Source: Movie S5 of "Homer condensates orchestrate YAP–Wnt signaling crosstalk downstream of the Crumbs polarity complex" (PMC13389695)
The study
The authors study Homer scaffolding proteins in cultured epithelial and cancer cells, and how two partner proteins, the Crumbs polarity complex component PATJ and the NDR kinase scaffold FRYL, affect where Homers are and how they behave. They also measure YAP and Wnt signaling.

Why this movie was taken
It follows a PATJ fragment and Homer3 together in living cells. The cells overexpress both GFP-tagged PATJ PDZ1-8 (a fragment containing PDZ domains 1 to 8; labelled only "GFP-PatJ" in the frames) and mCherry-Homer3. They are most likely human 293T cells, but the caption does not name the line. No sorbitol (osmotic stress) treatment is mentioned for this movie. Three panels show the same field: left, GFP-PATJ in grey; middle, mCherry-Homer3 in grey; right, merge (GFP green, mCherry red). The printed clock runs from 00:00 to 03:55 min (minutes:seconds); 48 frames, so about 5 s apart. Scale bar 10 µm.

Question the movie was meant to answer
How are the PATJ fragment and Homer3 distributed in a living cell, relative to each other, and does this change over a few minutes?

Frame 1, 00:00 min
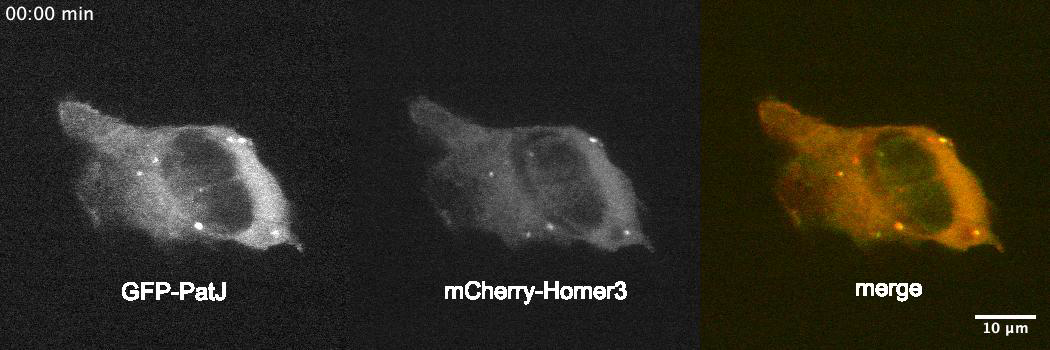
The cell is holding two overexpressed scaffold proteins in two states at once: a large dispersed pool and a few compact assemblies. Homer3 is known from other work to join through its C-terminal coiled coil into multimers, while its EVH1 domain binds proline-rich motifs. PATJ carries many PDZ domains and normally works with Crumbs and PALS1 at the apical junctions of polarized epithelia. Two such multivalent scaffolds could cross-link into clusters or liquid-like condensates, and live imaging can ask whether they share the same bodies and whether these move, fuse or dissolve within minutes.

At the start, both proteins fill the cytoplasm, including the protrusion, and are lower in two rounded areas, probably two nuclei or a lobed nucleus with a thin cytoplasmic seam between. GFP-PATJ is concentrated in a handful of roughly micrometre-sized or smaller puncta, beside the nuclear region and near the cell edge. Homer3 is enriched at several of these sites, so the two proteins probably share assemblies, although the match is incomplete and some puncta seem dominated by one protein. The lone cell shows no obvious junctional belt. One frame cannot separate dynamic condensates from solid aggregates or vesicle-bound clusters, and overexpression may favour any of them.

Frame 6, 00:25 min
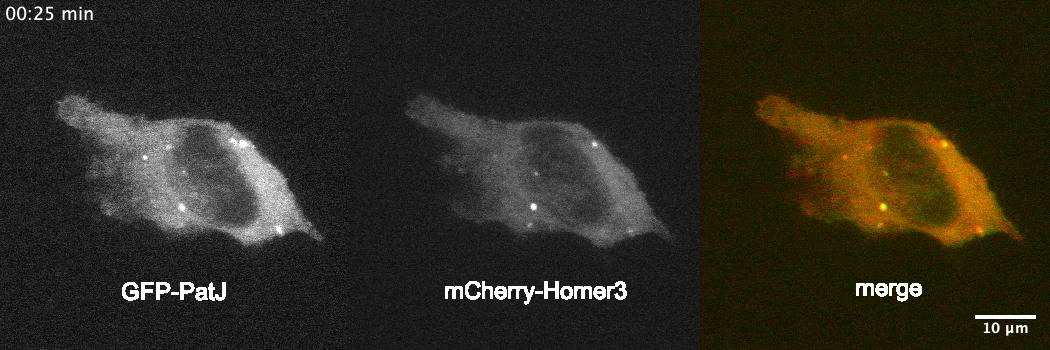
The shared assemblies persist as discrete bodies while the cell around them changes shape. The brightest punctum, beside the nucleus, travels about 4 µm and carries PATJ and Homer3 together, which strengthens the idea that both occupy one body. It drifts unevenly, with its largest step at the end; cytoplasmic flow as the cell deforms, or attachment to cytoskeleton or a moving vesicle, could each explain this.

A second assembly becomes visible in PATJ near the lower margin by 00:05. PATJ marks two touching lobes there at 00:10, whereas Homer3 forms one small spot in only one of them, so unequal sharing can exist inside a single body. At the upper margin, two neighbouring PATJ puncta briefly blur together but are distinct again, so this is not evidence of fusion; Homer3 is clearly enriched mainly in the brighter one. Fainter puncta come and go, probably by moving through the focal plane rather than by assembling and dissolving. The large diffuse pools remain.

The cell extends its pointed end away from the protrusion, and the two nuclear areas now appear as one elongated area, making a single nucleus with an overlying cytoplasmic fold more likely than two nuclei.

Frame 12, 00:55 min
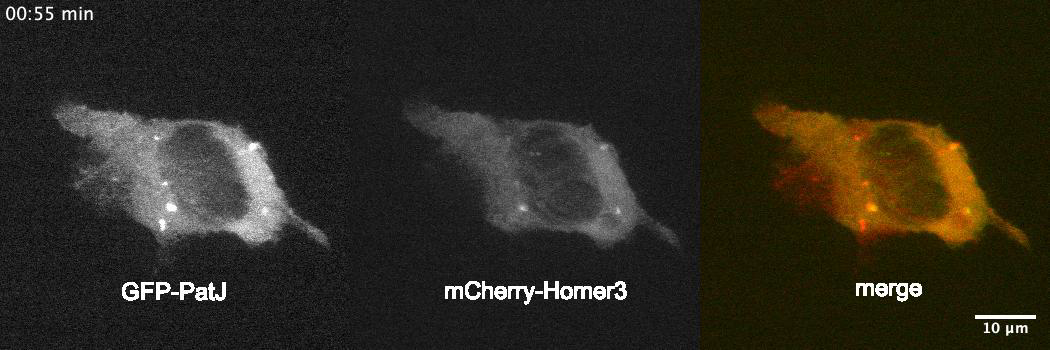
The two scaffolds keep sharing assemblies, but in proportions that flicker from one image to the next. The bright perinuclear body still carries PATJ and Homer3, and its earlier travel has slowed to a wobble of 1–2 µm. The lower-margin body changes in opposite ways in the two proteins: at 00:30 Homer3 is clear there while PATJ is faint, and by 00:55 PATJ is bright and Homer3 has faded into the background. A small punctum on the nuclear flank carries both proteins at 00:50. The punctum near the pointed end finishes dimmer in PATJ while Homer3 is clear. I rely on the labelled panels, since the merge assigns the two markers the other way round.

Along the far edge, two PATJ puncta become one elongated body; fusion is possible, but overlap or loss of focus would look alike. Homer3 finally outlines two nuclear lobes where PATJ shows one, so the channels probably differ slightly in time or focus, which would also explain much of the flicker in composition.

The cell body draws back at its pointed end, leaving a thin tail whose tip barely moves, probably still anchored.

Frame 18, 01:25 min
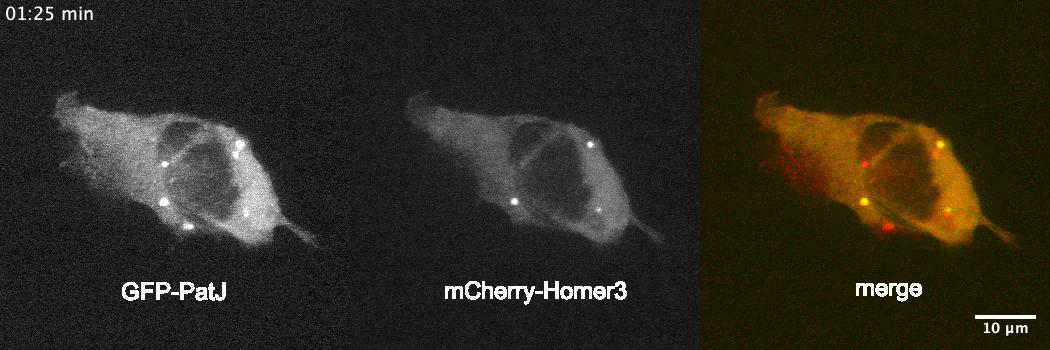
The assemblies keep their separate identities even as they move, which argues against rapid mixing into one uniform condensate. The perinuclear body remains compact and rich in both PATJ and Homer3, barely moving. Two PATJ bodies, one on the nuclear flank and one near the lower margin, have little or no Homer3 for most of this stretch. Both dim and recover, the latter reappearing about 5 µm along the margin at 01:05, with faint Homer3, if it is the same body. Bodies in both places showed Homer3 within the previous half minute, so these may be shared assemblies whose Homer3-rich part lies out of focus; PATJ clustering without Homer3, through other PDZ ligands or membrane-bound partners, is the alternative.

The possible fusion I noted at the far edge is not supported: two PATJ puncta repeatedly resolve there, and at the end Homer3 is concentrated mainly in the outer one. Close contact without merging would suit vesicle-bound or stiff clusters, but seconds-long contacts cannot exclude liquid ones.

A cytoplasmic seam crosses the nuclear area, vanishes, then returns at a new angle in both channels, consistent with a nuclear-envelope fold shifting in shape or focus.

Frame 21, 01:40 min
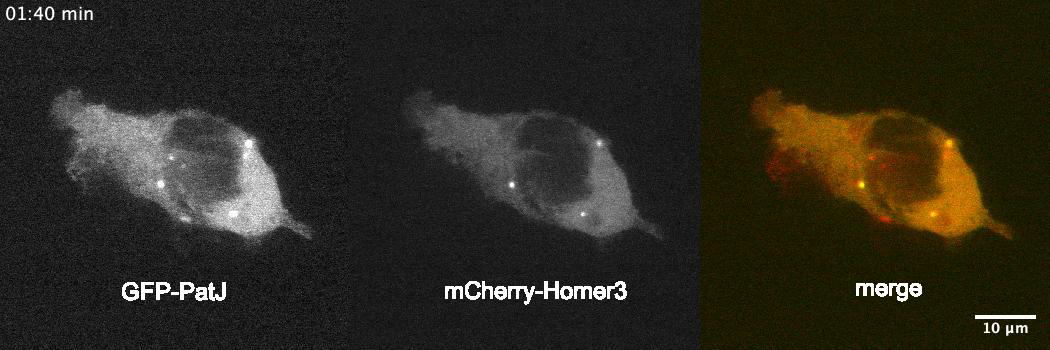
The two scaffolds are travelling together in at least two separate bodies. The body near the pointed end carries strong Homer3 at 01:20, fades until 01:30, then roughly doubles in Homer3 at 01:35 with a smaller rise in PATJ, as it shifts nearly 2 µm. A signal that fades and returns within seconds fits a preformed shared assembly leaving and re-entering focus better than release and recruitment, though exchange within 5 s cannot be excluded. The perinuclear body resumes moving, sliding about 3 µm along the nuclear flank, mostly after 01:30, while staying compact and rich in both proteins. Either cytoskeletal attachment or cytoplasmic flow could carry it.

PATJ-rich bodies on the nuclear flank and lower margin dim without gaining visible Homer3. At the far edge the two PATJ puncta still do not merge, and Homer3 marks mainly the outer one.

PATJ also extends into the ragged lower flank of the protrusion, where Homer3 is relatively weak. The two were nearly matched there at 00:00, so the suspected channel offset in focus or time is a stronger explanation than PATJ binding membrane or cortical partners, which remains possible.

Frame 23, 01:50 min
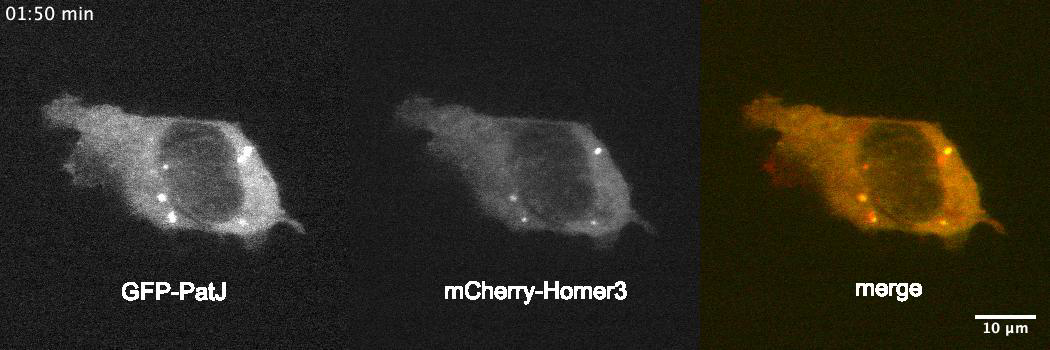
The assemblies keep moving separately, and the lower-margin body shows Homer3 again. It brightens in PATJ at 01:45, and a small matching Homer3 spot appears at 01:50. Homer3 recruitment is possible, but Homer3 was already visible in a body at this margin during the first half minute, so a mixed body returning to focus is more plausible, and PATJ need not cluster there alone. In the perinuclear body, Homer3 drops abruptly at 01:50 while PATJ stays bright; exchange between the two bodies cannot be inferred, given the suspected channel offset.

These two bodies approach from about 7 to 4 µm apart but stay distinct. Meanwhile the nuclear area loses its seam, becomes a smoother oval and reaches closer to the lower margin, so nuclear movement or cell deformation, or a focal change, may underlie some of these shifts.

At the far edge, PATJ forms an elongated double body while Homer3 brightens mainly in its outer part. This looks like two attached clusters that have not mixed, though close overlap remains possible.

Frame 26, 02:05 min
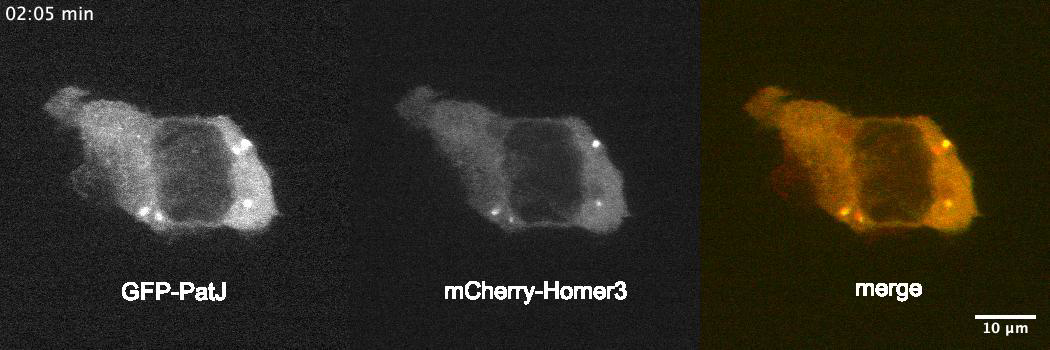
The assemblies keep their identities even when they lie side by side. The perinuclear body slides almost 4 µm toward the lower margin, mostly by 02:00, and ends beside the lower-margin body, about 3 µm away. They stay separate, so this approach does not test whether they can fuse. Homer3 persists in both, more weakly in the lower-margin body, so that body is mixed but Homer3-poor. Homer3's drop in the perinuclear body at 01:50 was transient, with signal strong again at 01:55, so focus or channel offset explains it better than loss of protein.

The nuclear-flank punctum brightens in PATJ at 02:00 and disappears by 02:05 without visible Homer3. It is only a weak candidate for PATJ clustering alone, because a punctum on this flank carried both proteins at 00:50. At the far edge, the PATJ pair separates and touches again while Homer3 marks only the outer partner, favouring two bodies over a merged one.

Between 01:55 and 02:00 the cell loses its thin tail and its end becomes blunt, while the shared body there shifts 2–3 µm inward. The tail probably detached and recoiled, carrying cytoplasm with it, though it could have left focus.

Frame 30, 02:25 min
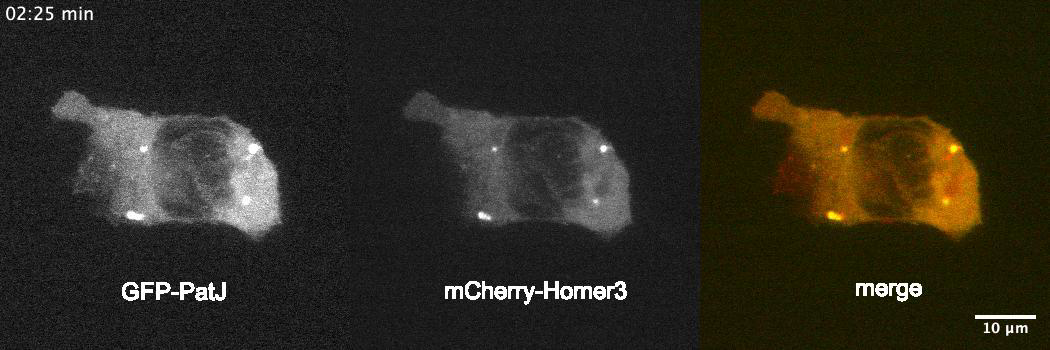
The two shared assemblies at the lower margin now join end to end, the strongest candidate for coalescence so far. They sit over 3 µm apart at 02:10, about 2.4 µm by 02:15, and by 02:20 form one rod, continuous in both proteins and about 3.4 µm long in PATJ and 2.3 µm in Homer3. At 02:25 the rod has not rounded up, and Homer3 still looks stronger in its outer part. Purified fluid condensates of micrometre size fuse in well under a second to a few seconds [PMC8514506], so these are probably viscous condensates, or stiff or vesicle-bound clusters pressed together; blur could also hide a gap.

On the nuclear flank facing the protrusion, PATJ puncta brighten, two at 02:20 and one at 02:25, which carries clear Homer3. This weakens the case for PATJ clustering alone there further, though it may be a different body.

The far-edge pair appears mostly as one body from 02:10; the inner partner may have merged or left focus. Cytoplasmic strands again cross the nuclear area, consistent with shifting folds or focus.

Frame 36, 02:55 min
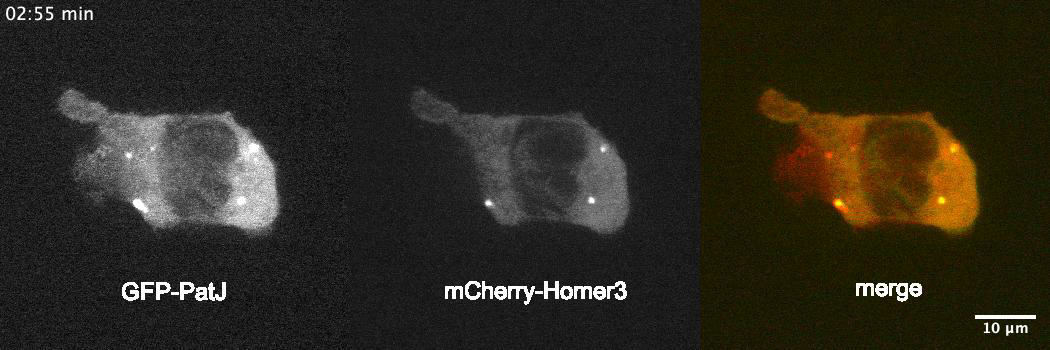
The joined assembly at the lower margin stays elongated for at least 35 s after contact. Its PATJ signal tilts with the changing margin but does not round up. Homer3 spans most of it until 02:45, dims at 02:50, and returns mainly at its outer end. This favours viscous, stiff or vesicle-bound clusters that adhere without mixing fully over a freely flowing droplet.

On the nuclear flank, two PATJ puncta are present at 02:30. One carries strong Homer3 by 02:40–02:45, then appears PATJ-only by 02:55. Homer3 simultaneously disappears from the ragged flank beside it, where PATJ remains, so a channel offset in focus or time explains the change better than selective Homer3 release. This also weakens my suggestion that PATJ binds cortical partners there.

At the far edge, the inner PATJ partner is visible again at 02:30–02:35, so its earlier disappearance was probably not a merger. The body near the blunt end keeps both scaffolds, while cytoplasmic folds over the nucleus change shape repeatedly.

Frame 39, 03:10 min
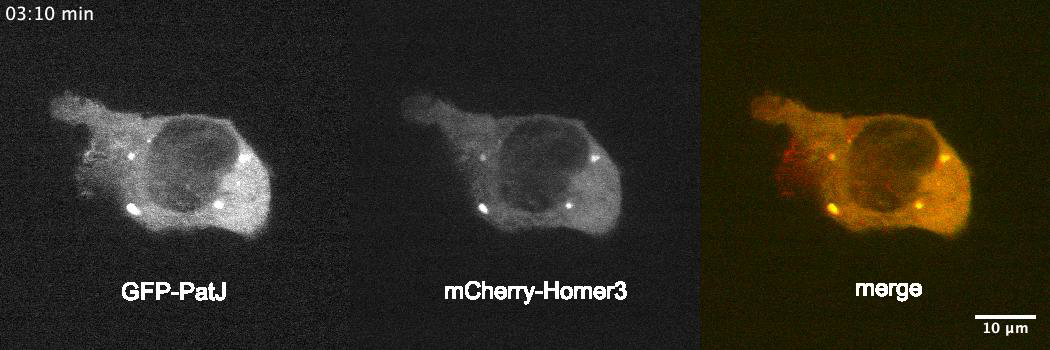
The joined assembly at the lower margin now looks a little more compact, a hint that it may be relaxing after contact. PATJ shortens from roughly 3.3 µm just after joining to 2.7 µm at 03:10 and Homer3 fills most of it, rather than sitting mainly at its outer end as at 02:55. It is still nearly twice as long as wide, and PATJ looked similarly compact for a moment at 02:45. Slow coalescence of a viscous condensate over about 50 s would fit; two stiff clusters tilting in depth remain possible.

The shared body near the blunt end jumps 3–4 µm to the nuclear border by 03:00, farther than the cell edge retracts, then nearly stops. Its Homer3 dims only at 03:00. The nuclear-flank punctum regains Homer3, clearest at 03:05, so its PATJ-only look was transient.

PATJ still outweighs Homer3 in the ragged flank, though Homer3 partly returns there by 03:10, which suits a shifting focal offset better than stable cortical binding of PATJ. The nucleus loses its folds and becomes a smoother oval.

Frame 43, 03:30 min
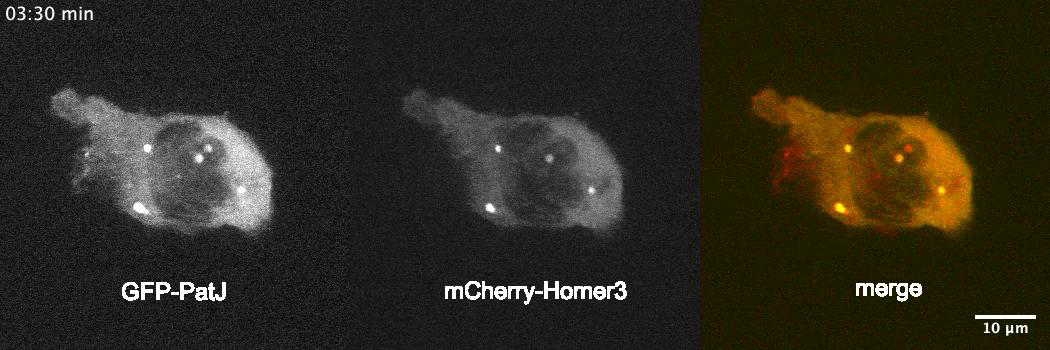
The paired assembly at the far edge now separates into two bodies of different composition, strengthening the view that such contacts are not fusion. One compact body rich in PATJ and Homer3 slides about 3 µm along the nuclear border by 03:20. At 03:25 PATJ forms an irregular cluster beside compact Homer3, and by 03:30 two puncta lie about 2.4 µm apart over the nuclear area, one shared and one bright in PATJ with no detectable Homer3. They shift 4–5 µm in that last step as nuclear lobes reappear, so they probably lie in a cytoplasmic fold or above or below the nucleus, not in nucleoplasm.

The nearby border body moves about 3 µm toward the cell edge at the same time. These different directions suggest local flow or cytoskeletal transport rather than whole-cell drift.

The lower-margin assembly regains an elongated PATJ tail from 03:20 while Homer3 stays compact, which weakens my hint of steady relaxation at 03:10; tilting, incomplete mixing or a slow, irregular coalescence could each fit. The nuclear-flank punctum brightens in Homer3, remaining a shared body.

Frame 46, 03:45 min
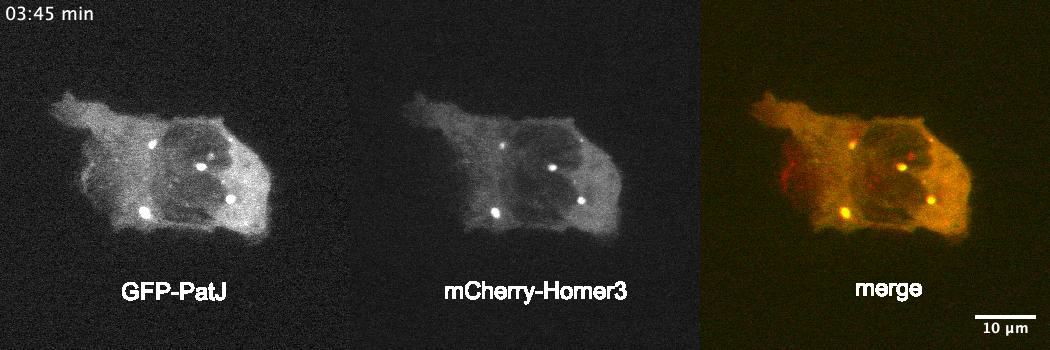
The two scaffolds stay together in four bright bodies that move independently, and the shared body over the nucleus now appears lodged in a cytoplasmic cleft. Its Homer3 brightens sharply at 03:35 and stays high. By 03:40–03:45 the nuclear area is split into two lobes, with this body at the inner end of the indentation between them. This supports my view that it is cytoplasmic, not nucleoplasmic. Its PATJ-rich neighbour nearly vanishes by 03:40 and returns faintly at 03:45, about 2 µm away and still with little Homer3, so the two have not merged. It is a reasonable candidate for PATJ clustering alone, though depth could hide weak Homer3.

The body that had moved toward the cell edge drifts about 2 µm back toward the nucleus, suggesting local flow or intermittent transport. The lower-margin assembly shortens again into an oval filled by both proteins, but its earlier reversal means tilting remains as likely as relaxation. PATJ still marks the thin ragged flank, as a curved rim by 03:45, without clear Homer3.

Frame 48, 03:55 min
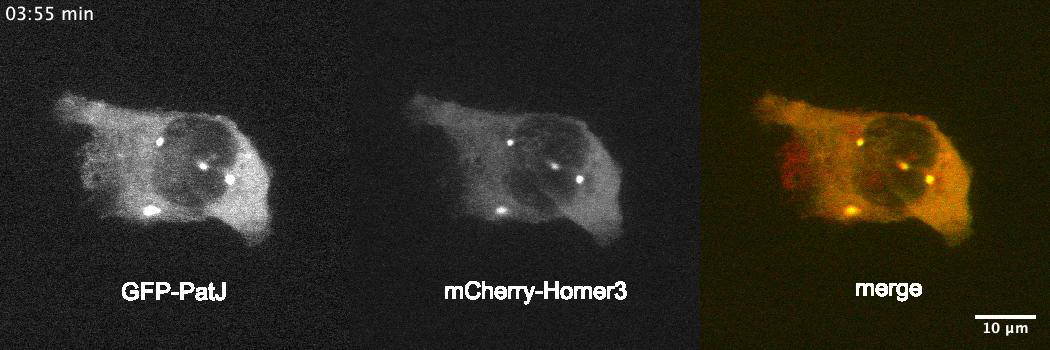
The shared assemblies end the movie as four compact bodies that have neither dissolved nor merged into one. The lower-margin assembly lengthens again in PATJ by 03:50, and Homer3 also looks slightly elongated at 03:55, so its shortening at 03:45 did not last. It is nevertheless shorter and thicker than just after contact, with a length-to-width ratio near 1.7 in PATJ over the last 20 s against 2.4 at first, which fits slow, incomplete coalescence; tilting can still explain the swings. The border body, bright in both proteins, slides about 3 µm along the nuclear edge, coming within roughly 5 µm of the shared body in the cleft. That body barely moves, and its Homer3 dims at 03:55 while PATJ stays bright, probably a focal or channel offset. Its PATJ-rich neighbour fades without visible Homer3, and remains only a candidate for PATJ clustering alone.

Over these four minutes the bodies do not become more numerous in Homer3, yet together they hold roughly twice as much Homer3 signal as at the start, while the diffuse cytoplasmic Homer3 falls by only about 6%. Homer3 may be joining existing bodies, or the bodies may have settled into the focal plane; photobleaching and volumetric imaging would separate these.

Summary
The cell keeps PATJ PDZ1-8 and Homer3 in two states throughout: a dispersed cytoplasmic pool, lower over the nucleus, and a few roughly micrometre-sized shared bodies. Homer3 is known from other work to form tetramers through its coiled coil and to bind proline-rich motifs through its EVH1 domain [PMC10322149], and PATJ carries many PDZ domains, so cross-linking probably builds these bodies, although no binding is tested here. At 00:00 several PATJ puncta are present and only some carry clear Homer3. By 01:25 the perinuclear body is rich in both, while other puncta look PATJ-only for a time, although bodies in the same places showed Homer3 earlier. Between 01:55 and 02:00 the cell loses its thin tail and its end becomes blunt. Two shared bodies meet at the lower margin and form a continuous rod by 02:20. The rod becomes shorter and thicker unevenly, and is still elongated at 03:55. The far-edge pair repeatedly touches and separates, moving apart over the nucleus by 03:30. By 03:55 four bodies are bright in both proteins, having moved independently as the cell and nucleus changed shape.

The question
The movie answers this partly. It clearly shows that PATJ PDZ1-8 and Homer3 share a diffuse cytoplasmic pool and discrete mobile bodies (00:00, 02:05, 03:10, 03:55). Sharing looks incomplete early and complete in the four brightest bodies at the end. Over four minutes the Homer3 signal held in compact bodies roughly doubles, without more Homer3 bodies and with diffuse Homer3 falling by only about 6%. Whether this is recruitment or bodies settling into focus is uncertain, because apparent composition flickers within 5 s as focus and channel timing shift. The merge assigns the two markers opposite to the expected way, so which protein dominates an unequal body rests on the panel labels. One overexpressing cell, without single-protein controls or photobleaching, cannot show that PATJ causes Homer3 clustering or that the bodies are liquid.

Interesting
First, the joined lower-margin assembly relaxes slowly and incompletely within about 95 s (02:20–03:55). Its PATJ length-to-width ratio falls from about 2.4 to 1.7, with reversals, and Homer3 compacts too. Purified fluid condensates of a few micrometres fuse in tens of milliseconds to about 2 s [PMC8514506], whereas simulated condensates with long-lived bonds can stall before merging [PMC11788481]. It may be a viscous or gel-like condensate, or adhering vesicle-bound clusters that tilt. Confidence is moderate for slow relaxation and low for its cause. Fast volumetric imaging, half-body photobleaching and a membrane dye would test this.

Second, one far-edge partner stays PATJ-rich beside a Homer3-rich body, and at 03:30 the two lie about 2.4 µm apart over the nucleus with Homer3 detectable in only one. PATJ may form some clusters with little Homer3. Confidence is moderate, because both bodies are seen in the same frame but could differ in depth. PATJ's excess in the ragged flank is weaker evidence: the two proteins nearly match there at 00:00 and Homer3 drops abruptly at 02:50, as an offset would produce. Simultaneous two-channel volumes and PATJ expressed alone would test it.

Third, the bodies move several micrometres in bursts, in different directions, and one comes to lie over the nucleus, near a cleft between lobes by 03:45. Local flow, motor transport or nuclear deformation could drive this. Confidence is high for the movement and low for its cause. Microtubule or actin inhibitors, with nuclear-envelope labelling in three dimensions, would separate these.

